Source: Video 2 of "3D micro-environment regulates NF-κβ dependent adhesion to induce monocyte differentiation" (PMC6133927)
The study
The authors culture human monocytic cells (mainly the THP-1 leukaemia line) with or without chemical inducers such as PMA or LPS, and in liquid or gel surroundings, and ask how adhesion relates to differentiation into macrophages.

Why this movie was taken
It is an untreated control, 1 h after seeding on glass, in a set that also has untreated cells at 0 h and PMA-treated cells at 1 h. The cells are filmed live by reflection interference microscopy (60x water-immersion objective with extra 1.5x magnification, EMCCD camera). There is no fluorescent marker: grey level reports the distance between the lower plasma membrane and the glass, and places closer to the glass look darker because of destructive interference. Single panel; the area outside the cells is flat grey, apparently masked. 299 frames; frame interval and scale bar are not given.

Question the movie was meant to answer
In untreated cells 1 h after seeding, where does the membrane come close to the glass, and how does this pattern behave over time?

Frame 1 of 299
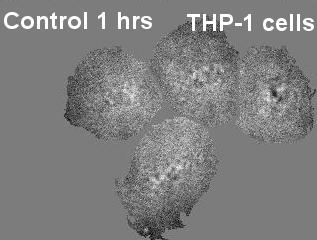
Four untreated THP-1 monocytes sit in a tight group, and by 1 h each has already laid a broad patch of its lower membrane against the glass. These leukaemia cells normally grow in suspension. To hold a surface, a monocyte has to bring its membrane through the repulsive sugar coat so that integrins can bind, probably here to serum proteins adsorbed on the glass, while actin pushes the edge outward and the cortex and membrane tension resist. Where bonds are sparse, the membrane hovers and undulates; where they hold, it is pinned close. The movie asks where this happens without PMA, the usual differentiation trigger.

At this moment closeness is uneven and polarised. The margins facing away from the group are darkest, so closest to the glass, especially the ragged, pointed outer edge of the lowest cell, which suggests protrusions or retraction remnants anchored there. Edges facing neighbours are generally paler, perhaps because spreading is restrained on that side. Cell centres are mostly brighter and so probably higher, but mottled, and the rightmost cell has one compact dark spot that could be a local contact. Interference is periodic, so brightness alone does not fix height, and a single grainy frame cannot separate membrane fluctuation from camera noise.

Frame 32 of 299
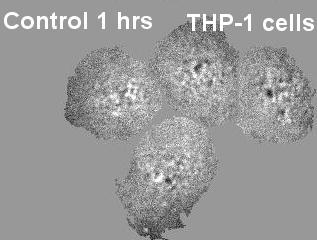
The lower membrane of each monocyte is restless under the cell centre and quiet along most of the rim. In all four cells, coarse dark and bright patches beneath the middle keep appearing, shifting and vanishing, while the band facing neighbours keeps only fine grain and the dark outer margins persist. The rightmost cell is the exception, as its agitation reaches weakly into the outer margin. Because the patches are larger and stronger than the grain, they go beyond camera noise and most likely report real height changes. Moving organelles just above the membrane could add some contrast.

The rightmost cell's dark spot fades by about frame 12, so my earlier reading of it as a local contact should be a transient approach. Next to it, membrane that had stayed raised for most of the interval drops within a frame or two into a compact dip at frame 31, and the upper and lowest cells also hold compact dips by frame 32. Probably the rim is held by bonds or cortical tension, while the poorly bonded centre is moved by thermal undulation and actomyosin forces. The outline is one fixed mask and each cell's average is tied to the background, so edge advance and lifting of a whole cell cannot be seen.

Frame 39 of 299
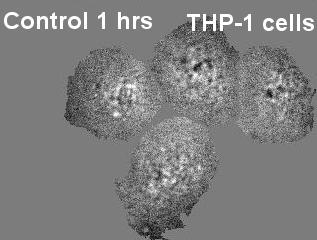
The central membrane of each monocyte keeps rearranging, but its close approaches do not all last equally long. In the lowest cell, a compact dark dip holds for several frames beside a bright patch, stretches into an irregular dark streak by frame 38, and is paler but still there one frame later. The upper cell's dark patch persists throughout and gains a second dip beside it, and the rightmost cell's main spot stays nearly in place while its lower companion fades. Central approaches can therefore linger, though nothing shows that they are bonded.

Persistence over consecutive frames means these are not camera noise. Probably the membrane sags slowly, held briefly by a few weak bonds or by cortical actin pushing down; an organelle parked just above could look similar. Around this, the outer rims stay dark.

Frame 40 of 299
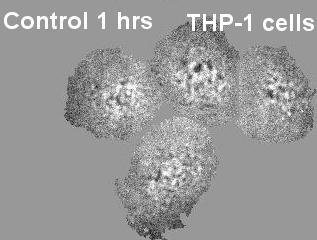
Under each cell centre the membrane changes in fine detail within a single frame, while a few close approaches hold their position. In the upper cell, the elongated dark patch shortens into a rounder spot, with bright patches now stronger around it. In the left cell, an isolated bright patch breaks up among new mottling. The rightmost cell keeps its main dark spot, though paler and less compact. The lowest cell still has a short dark streak where the earlier dip lay.

This suggests fast, small height fluctuations around slower sags, which are probably kept low by local cortical forces or a few weak bonds. Organelles moving just above remain an alternative, and one frame step cannot show that any spot is adhesive. The dark outer rims stay put.

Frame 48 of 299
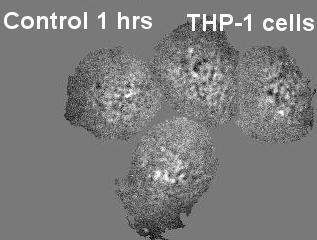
The central membrane of the lowest monocyte switches from a close approach to a lasting raised area, while two neighbours hold their dips. In the lowest cell, the dark streak is gone by frame 42 and a bright cluster takes over its site to frame 48, changing only in detail. That dip was therefore a temporary sag rather than a durable anchor, and high regions can persist as well as low ones. Probably the few bonds or the cortical push holding it were lost and the membrane relaxed upward, though an organelle or interference order could also brighten the spot.

The upper cell keeps its main dark patch throughout, bending into a hook by frame 48 as the second dip beside it fades, and the rightmost cell's spot stays in place while varying in strength. Such site memory suggests local cortical support or weak bonding, but neither patch grows as a maturing contact might. In the left cell, a dark spot at frame 44 soon fades. The dark outer rims persist.

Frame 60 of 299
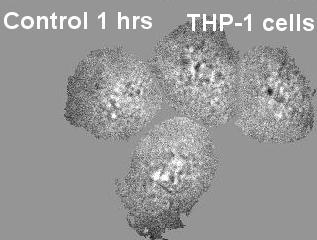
The central membrane of two monocytes is held low at fixed sites while the fine detail around them is continually remade. In the rightmost cell, the close approach pales around frame 54 but is not lost, and by frame 56 it is compact and dark again. It has now stayed down at one place for about 30 frames, so something must keep pulling or pushing it there: a sustained cortical push or a small cluster of weak bonds would do this, though a parked organelle could look alike.

The upper cell's main dip also holds its site throughout, while its shape passes from a hook to rounder dips around frames 56–58 and ends as a short slanted patch, so this low region is reshaped rather than enlarged. The lowest cell's raised cluster persists, with a second bright lobe toward the cell middle by frames 57–60, while the left cell's bright patches shift and disperse. The dark outer rims hold, so central remodelling leaves the marginal closeness unchanged.

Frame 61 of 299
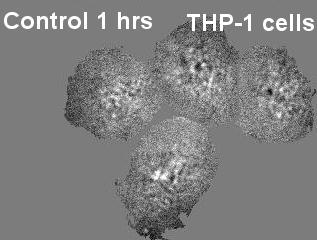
Within one frame, the monocytes remake the fine relief of their central membranes but keep the main low and high sites. In the upper cell, the slanted close approach rounds up in place and a second dark dip nearby, toward the outer margin, becomes clearer. The rightmost cell keeps its compact dip. The lowest cell keeps the core of its raised cluster, while the newer lobe toward its middle becomes patchy without being lost. In the left cell, coarse bright patches give way to finer mottling.

This again fits fast, small undulations over slower cortical support or weak bonding, although organelles could contribute and one step cannot separate these causes. The dark outer rims hold.

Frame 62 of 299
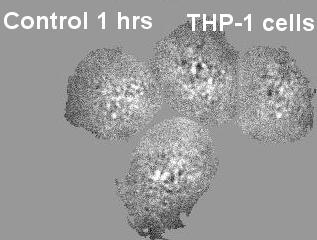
The monocytes keep their main central high and low sites through this step, while the membrane around them is reworked. In the upper cell, both dips stay in place and a raised patch beside the larger one becomes stronger, so the membrane bends sharply between neighbouring heights. The lowest cell keeps its paired raised cluster, and the dip next to it becomes clearer; its newer lobe is patchy but still there. The rightmost cell's dip holds its site but loses compactness, and the left cell's mottling rearranges around a small bright spot that stays put.

Adjacent highs and lows probably reflect uneven cortical support or sparse bonding, with faster undulations superimposed; organelles could mimic either. The dark outer rims do not change.

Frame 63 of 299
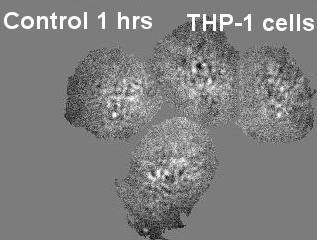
The central membrane relief of each monocyte shifts again around sites that mostly stay in place. In the lowest cell, a small dark dip opens within the raised cluster and divides it into smaller bright lobes, while the neighbouring dip remains. A long-lived high area can therefore be partly remodelled in a single step, so it is probably not one stiff raised dome. The upper cell's main dip stays compact between bright patches, but its companion toward the outer margin fades, making that one look less well supported. The rightmost cell's dip becomes paler and more diffuse after more than 30 frames at one place, and the left cell's small bright spot holds as the mottling around it changes.

Local cortical forces or reversible bonds probably keep these sites, with undulations or organelle movement altering their detail. The dark outer rims hold.

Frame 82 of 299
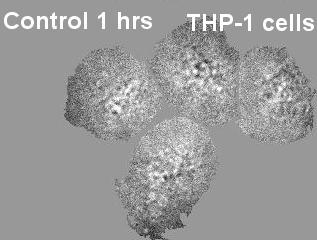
The rightmost monocyte lets go of the close approach it had held since frame 31: the dip is gone by frame 65 and the same spot is strongly raised by 67–68, while a smaller dip opens beside it among bright patches. A site kept low for about 33 frames can thus reverse within a few frames, as expected if a cortical push ends or a few weak bonds fail together. An organelle shifting above could give the same reversal. Coarse relief reaches this cell's outer margin as well, no more at frame 82 than earlier, so its rim was never as quiet as the others.

In the lowest cell, bright patches appear by frame 73 between the raised cluster and the ragged end and persist to 82, suggesting that the membrane there has risen or loosened, and its central dip is strongest around 76. The upper cell's main dip varies in strength but never leaves its place, and a second compact dip forms by about 76 on the side toward the rightmost cell. The left cell's small bright spot fades. The dark outer margins persist.

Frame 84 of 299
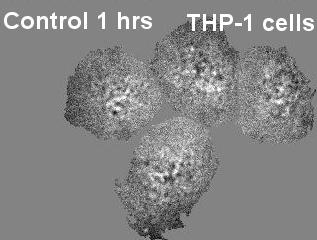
Over these two frames the monocytes keep their main central sites, while the detail around them keeps reorganising. In the rightmost cell, the relief toward the outer margin changes its pattern but not its strength, so agitation there is a standing feature of this cell. In the lowest cell, the raised patches toward the ragged end pale, while the central dip persists and broadens between bright lobes.

The left cell's small dip weakens at frame 83, then is compact and dark at nearly the same place at 84, now flanked by curved raised bands. The upper cell's dips blur into a looser low region beside a raised band that holds through both frames. Probably cortical forces or reversible bonds keep these sites, though shifting organelles could look similar. The dark outer rims hold.

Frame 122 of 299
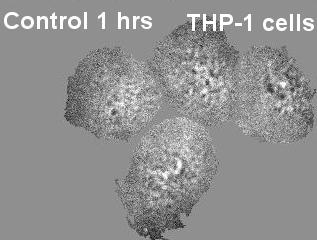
The rightmost monocyte now builds the strongest close approach of this interval. Its membrane is only loosely mottled until frame 97, forms a compact dip by 103, and by 114–122 holds a broader group of joined dark patches beside a sharply raised spot. This qualifies my earlier statement that such patches do not grow. The slow build-up suggests sustained cortical pushing, or several weak bonds forming close together; an organelle settling above could look alike, and nothing yet shows lasting adhesion.

The upper cell meanwhile gives up its long-held dip. It fades after about frame 90, shifts slightly, and is replaced by raised membrane by 109; a new compact dip beside this raised patch is strongest at 114–116. The left cell's dip is lost by frame 89, its site is raised around 92–95, and the dip is back by 104 and again from 113, a revisited site. In the lowest cell, one central dip is lost after about 111 and a narrower one stays beside a curved raised ridge, which strengthens from about 97 and is a crescent by 122.

The dark outer rims hold while the central approach in the rightmost cell grows.

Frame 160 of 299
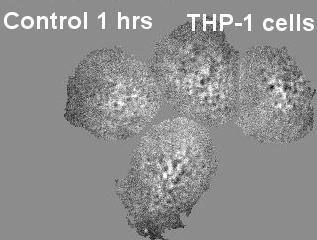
The rightmost monocyte loses part of the broad close approach it had built up but keeps one dip of it. The half nearer the cell middle fades by about frame 129, while the dip on the side of the neighbouring cell stays at its site to 160, palest around 138–141, and a new companion opens across a raised patch by about 150. The approach neither spreads nor matures, yet one spot is held low throughout, so sustained cortical pushing or a few bonds replaced as they break fit better than a growing adhesion. A parked organelle could look similar.

In the lowest cell, the raised crescent changes shape but stays high until about 145. A strong elongated dip is clear beside it by 147, disperses by 154, and gives way to raised ridges flanked by small dips at 160. The upper cell holds a dip beside a raised patch until about 154; this then closes and a rounded dip opens nearer the cell middle by 160. The left cell's dips come and go among shifting bright patches.

The dark outer rims persist while the membrane keeps approaching the glass centrally.

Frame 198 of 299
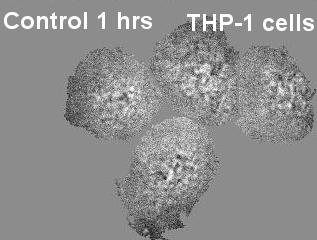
The upper monocyte now forms the steadiest central relief so far, a compact raised lobe with a dip beside it, both in place from about frame 165 to 198. Its other compact dip, seen at 166, is gone by 173. A neighbouring high and low held together suggest a local structure that bends the membrane, probably uneven cortical support or a small bonded patch next to a lifted one; an organelle resting just above the membrane is a real alternative.

The rightmost cell keeps the dip nearest its neighbour until about 193, paired with a second dark dip through 163–179 and part of a broader dark group at 185, and ends with small dips among raised patches. This second build-up also disperses, which argues against maturing adhesion. The lowest cell's parallel raised ridges change shape through 185, a broader dip forms around 188–192, and two separate compact dips are there at 198. The left cell is nearly smooth at 185 before dips return.

The cells mostly rework their centres out of step, so each cell's own mechanics, rather than shared focus drift, probably drives the relief. The dark outer rims, including the ragged end, persist.

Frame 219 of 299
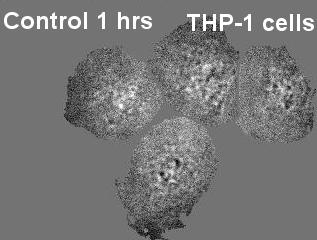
The lowest monocyte holds its membrane down at one central site and revisits another. The dip nearer the ragged end varies in strength but stays dark from frame 199 to 219, with a raised patch beside it. Its partner toward the neighbours is mostly faint or replaced by raised membrane from about 204 to 215 and is compact and dark again by 217–219. Two sites in one cell can thus be supported independently, probably because cortical pushing or weak bonding is sustained at one and intermittent at the other; a lingering organelle could look similar.

The left cell does the reverse: its central dips give way by 205 to raised patches, and one bright spot stays near the same place from about 202 to 219. The rightmost cell's dips are weaker around 206–215 than before, and a compact one is there at 219. The upper cell keeps both its raised lobe and the dip beside it, although the lobe pales at times and finer relief with small dips surrounds it.

The dark outer rims persist.

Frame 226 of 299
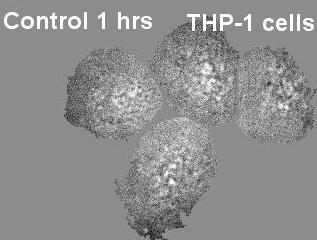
Three of the monocytes let some central close approaches give way to raised membrane within a few frames of one another. In the lowest cell, the dip toward the neighbours is dark to frame 220 and gone by 223, when bright patches appear; its partner nearer the ragged end only pales. The upper cell's raised lobe, briefly paler around 221, strengthens again by 224 and is joined by a second raised patch, while the dip beside it shrinks. The rightmost cell loses its dark group after 221; raised patches toward its outer margin then last to 226, beside a small new dip.

Release of local cortical pushing or a few weak bonds would let the membrane relax upward, though organelle movement or interference order could contribute. The overlap is too brief and partial to show that the cells are coupled, since four restless centres will sometimes change together by chance, and the left cell instead exchanges its strong bright spot for finer mottling. The dark outer rims hold.

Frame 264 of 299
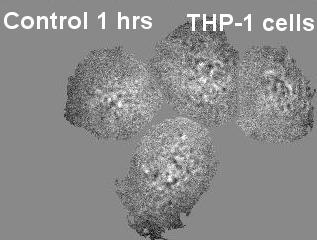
The upper monocyte replaces a long-held raised lobe with close approaches at almost the same place. A dip opens at the border of the lobe by frame 231 and is ringed by bright membrane at 239; the lobe itself is gone by 246, and two dips near its site then hold to about 261, looser at 264. A dip ringed by raised membrane would fit local cortical pushing or a small bonded patch that bends the membrane around it, although an organelle or interference order could look similar.

In the lowest cell, the dip nearer the ragged end darkens again around 234 and is lost by 240, while the raised patch beside it stays up; other dips form by 248 and several are scattered there at 264. The rightmost cell's dark group at 232 gives way to a hooked dip that holds from about 245 and ends as elongated dips beside curved raised bands. The left cell gathers bright raised spots, then opens a compact dip among them that is clearest around 251–254 and reduced by 258.

The dark outer rims, including the ragged end, persist.

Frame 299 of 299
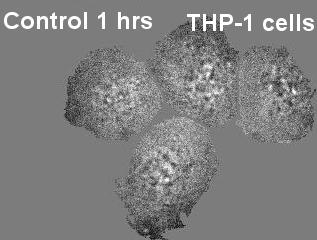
The monocytes end the movie still bringing their central membranes down and releasing them, without turning any approach into a lasting, growing contact. The rightmost cell's dark group broadens to about frame 280, largely collapses by 283, and rebuilds as separate dips from about 286 to 299 among sharply raised spots. The upper cell's dips are lost by about 270 and a raised lobe returns from 271 to the end, almost exactly where the earlier lobe stood, with a dip beside it again from about 278. This repeated pairing suggests a local structure that outlasts each approach, probably in the cortex, though an organelle returning to one place would do the same. The lowest cell keeps exchanging dips and raised patches in its middle, while its membrane facing the neighbours stays as smooth as before. The left cell's dips at 281–287 end as fine mottling.

Intermittent cortical pushing and short-lived bonds remain the likeliest drivers, with organelle traffic not excluded. The dark outer rims, including the ragged end, persist. Thus closeness is stable at the outer margins and impermanent centrally, though rim darkness alone does not prove bonding.

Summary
Four untreated THP-1 monocytes keep a close, steady outer margin, while their central membrane keeps approaching and leaving the glass. In general, a cell stays attached when integrin bonds and actin forces overcome the repulsive sugar coat, membrane tension and cortical resistance. The cells are already flattened at frame 1, with the darkest membrane along margins facing away from neighbours, and this rim pattern is in the same place at frame 299. Only the rightmost cell's outer margin is clearly agitated.

Most central dips last a few frames, but some are held far longer at one site: about frames 15–90 in the upper cell, 31–63 and about 115–193 in the rightmost cell. Raised areas persist too, such as the upper cell's lobe from about 165 to 240. Such sites can reverse quickly: the rightmost cell's dip is lost by 65 and strongly raised by 68. The left cell's relief is the least lasting. Cortical pushing and short-lived bonds probably drive this, although moving organelles could contribute. In HeLa cells, fluctuations seen by this kind of microscopy are reported to be mainly thermal with a weak active part (PMC10787898); this movie cannot separate the two.

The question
The movie answers this partly. The membrane comes closest in two kinds of place: persistent outer margins, especially the lowest cell's ragged end (frames 1 to 299), and small central dips that last from a few frames to about 80 before vanishing. Frames 31–68 show one dip form, hold and reverse; frames 103–198 show a group build, shrink to one held dip and disperse. No central approach becomes a lasting, growing contact.

Darkness does not prove bonding, and periodic interference leaves absolute height uncertain. One fixed mask outlines the cells, so spreading cannot be judged, and each cell's average is tied to the background, so lifting of a whole cell and height differences between cells are hidden. Without a frame interval, lifetimes cannot be given in seconds. In the companion movies, untreated cells at 0 h have a similar restless, mostly bright centre, whereas one of two PMA-treated cells keeps a broad dark patch under its centre; so few cells cannot establish a PMA effect.

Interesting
1. Sites are remembered. A dip is two to three times likelier than average at the same spot 20 frames later, partly because some never left. The upper cell rebuilds a raised lobe with a dip beside it at the place used before (about 165–229 and 278–299). This could mean cortical memory, reversible bonding or a docked organelle. I am fairly sure of the memory, unsure of the cause. Film actin, integrin and organelle reporters alongside dual-wavelength interference, then inhibit actin, myosin II or integrins.

2. The closest margins face away from neighbours. Cell contact may bias adhesion outward, but these margins also face the edges of the view, so uneven illumination could add to the darkness. The pattern is clear here; with one group its cause is a guess. Compare isolated cells, pairs and groups placed anywhere in the field, and block cell–cell adhesion.

3. The quiet rim may mean two things. The paler rim facing neighbours is quiet at a grey level where height changes should show, so it is probably truly restrained. The darkest margins may sit near an interference minimum, where small movements give little contrast. A second wavelength would tell whether they too are still.

